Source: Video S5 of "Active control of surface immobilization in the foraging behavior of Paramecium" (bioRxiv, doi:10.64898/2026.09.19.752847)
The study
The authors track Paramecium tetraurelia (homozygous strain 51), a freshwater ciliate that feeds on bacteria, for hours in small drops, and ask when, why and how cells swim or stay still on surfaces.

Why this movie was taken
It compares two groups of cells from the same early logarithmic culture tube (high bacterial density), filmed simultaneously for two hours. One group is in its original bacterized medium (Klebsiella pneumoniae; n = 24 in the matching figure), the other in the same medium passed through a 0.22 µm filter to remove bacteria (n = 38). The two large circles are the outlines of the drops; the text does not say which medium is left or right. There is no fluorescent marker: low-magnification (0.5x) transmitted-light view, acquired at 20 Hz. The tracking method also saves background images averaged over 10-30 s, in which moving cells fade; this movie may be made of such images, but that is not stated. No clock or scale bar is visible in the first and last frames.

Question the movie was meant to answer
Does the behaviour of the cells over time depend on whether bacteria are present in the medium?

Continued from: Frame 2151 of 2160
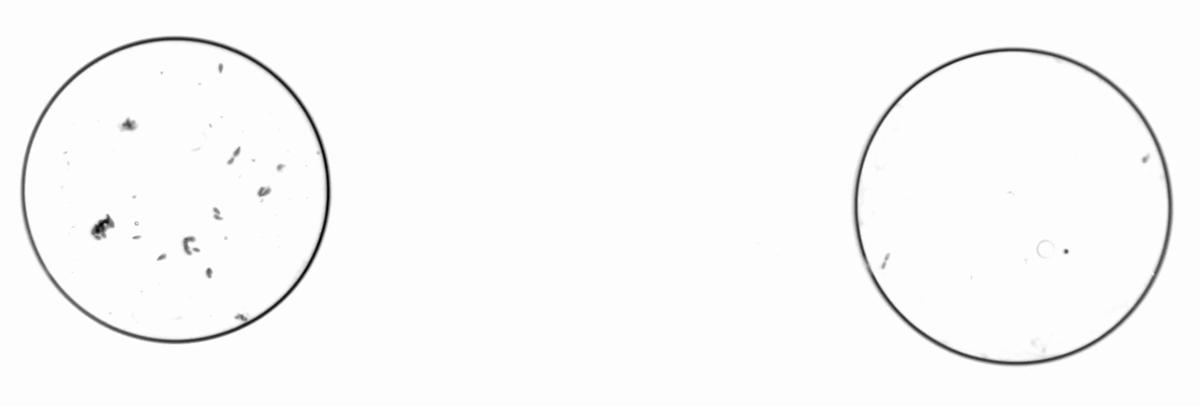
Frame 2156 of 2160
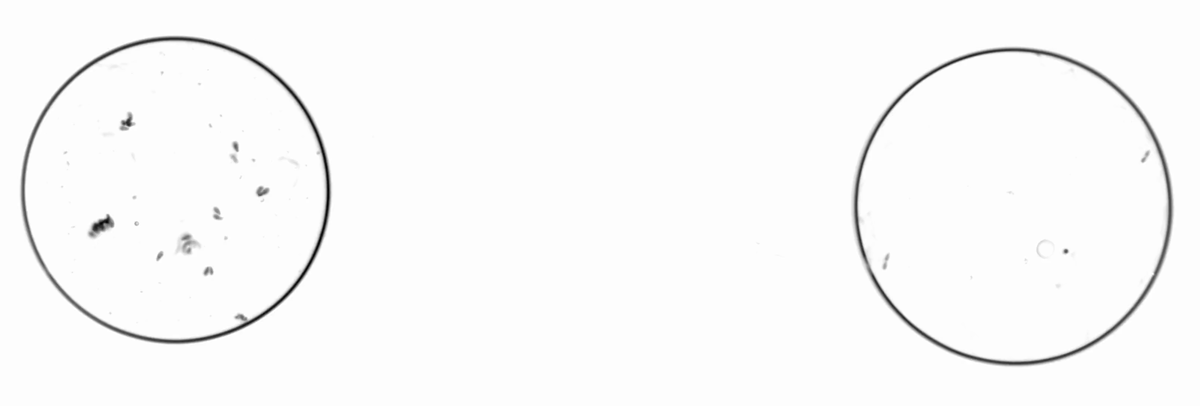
The first drop's lone cells are the ones resuming movement this time, while its groups and pairs keep their sites. Three single cells have left: one near the rim, one beside the small particle, and one in the outer middle, where a fresh curved trail suggests that it swam off. Another lone cell only pivoted. Neighbours or shared food may therefore lengthen a stop, though three departures are too few to prove it.

The arc of cells blurred into a swirl around a few darker bodies, so its members probably began circling together without dispersing. The upper group did the reverse, sharpening into a rosette, and the clump beside the bubble stretched into a row of closely packed cells.

The end-to-end pair parted slightly and its lower member blurred. Having met as neighbours, they were probably just touching, not dividing. Two other pairs barely moved.

In the other drop, the two-part body and the edge cell both stay, still apart.

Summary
Paramecium swims by ciliary beating but can also settle on surfaces and feed, and the two drops diverged in how cells divided their time between these states. Times assume the frames span the two hours evenly (about 3.3 s each). At the start, neither drop held a settled population. By about 15 min (frame 271), a dozen or more cells in one drop had stopped; the settled area nearly doubled by 30 min (541), to roughly 25-30 cell-equivalents, then stayed broadly level while individuals exchanged places. By about 62 min (1121), most had gathered into one aggregate. It crossed the probable bubble as a unit, wandered and split by about 86 min (1546), and one part moved to the drop's edge by 91 min (1641). That part largely dispersed into single and paired stops by about 106 min (1901), while other groups lasted to the end. In the other drop, cells mostly kept swimming. A few stopped, some for several minutes, but never formed a lasting aggregate; several of these were probably dividing. Bacteria probably supply food and a physical or chemical cue for staying, but the movie shows none of these directly.

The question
The movie answers partly. Behaviour clearly differs between sister groups: one drop has many settled, aggregating cells from frame 271 to the end, while stationary bodies in the other usually cover less than a tenth of that area (compare 1306, 1641, 1986 and 2156). This is the result expected if bacteria promote staying and the settling drop is the bacterized one, which is likely but not shown. Timing matters too: the difference builds over about half an hour and then lasts, while its spatial form keeps changing. Stops in the other drop suggest that abundant bacteria are not strictly needed to pause, though some of those stops probably reflect division rather than feeding. One drop per condition, unequal cell numbers and unresolved swimmers limit the conclusion, and the mechanism remains open.

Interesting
1. Aggregates travel, split and turn as units (1129–1173, 1471–1641, with later swirls). Cells may be holding a loose bacterial floc and propelling it with their cilia; a CO2-acidified patch could look similar. I am fairly sure of the cohesion, unsure of the cause. Test: label the bacteria fluorescently, image pH, and try dispersed bacteria or buffered medium.

2. Several stops in the mostly swimming drop look like transverse division. A waisted body lengthened over about eight minutes (1593–1737), and others split into, or left behind, small cells about half as dark (1097–1101, 1181–1185, 1737–1741, 1813–1817). Cells may stop or slow while dividing whether or not food is present. I am fairly confident of the division, though touching pairs are possible in single cases. Test: image at higher magnification with a nuclear label, and separate dividing from feeding stops.

3. The probable bubble in the settling drop shrank to a dot, while the ring in the other drop lost only about a sixth of its radius (1, 1986, 2156). Greater oxygen consumption there could hasten dissolution, and low oxygen could affect settling. Confidence is low: the bubbles may differ in gas content or shape, and the other ring may not be a bubble. Test: use oxygen sensors, and compare live with killed bacteria.

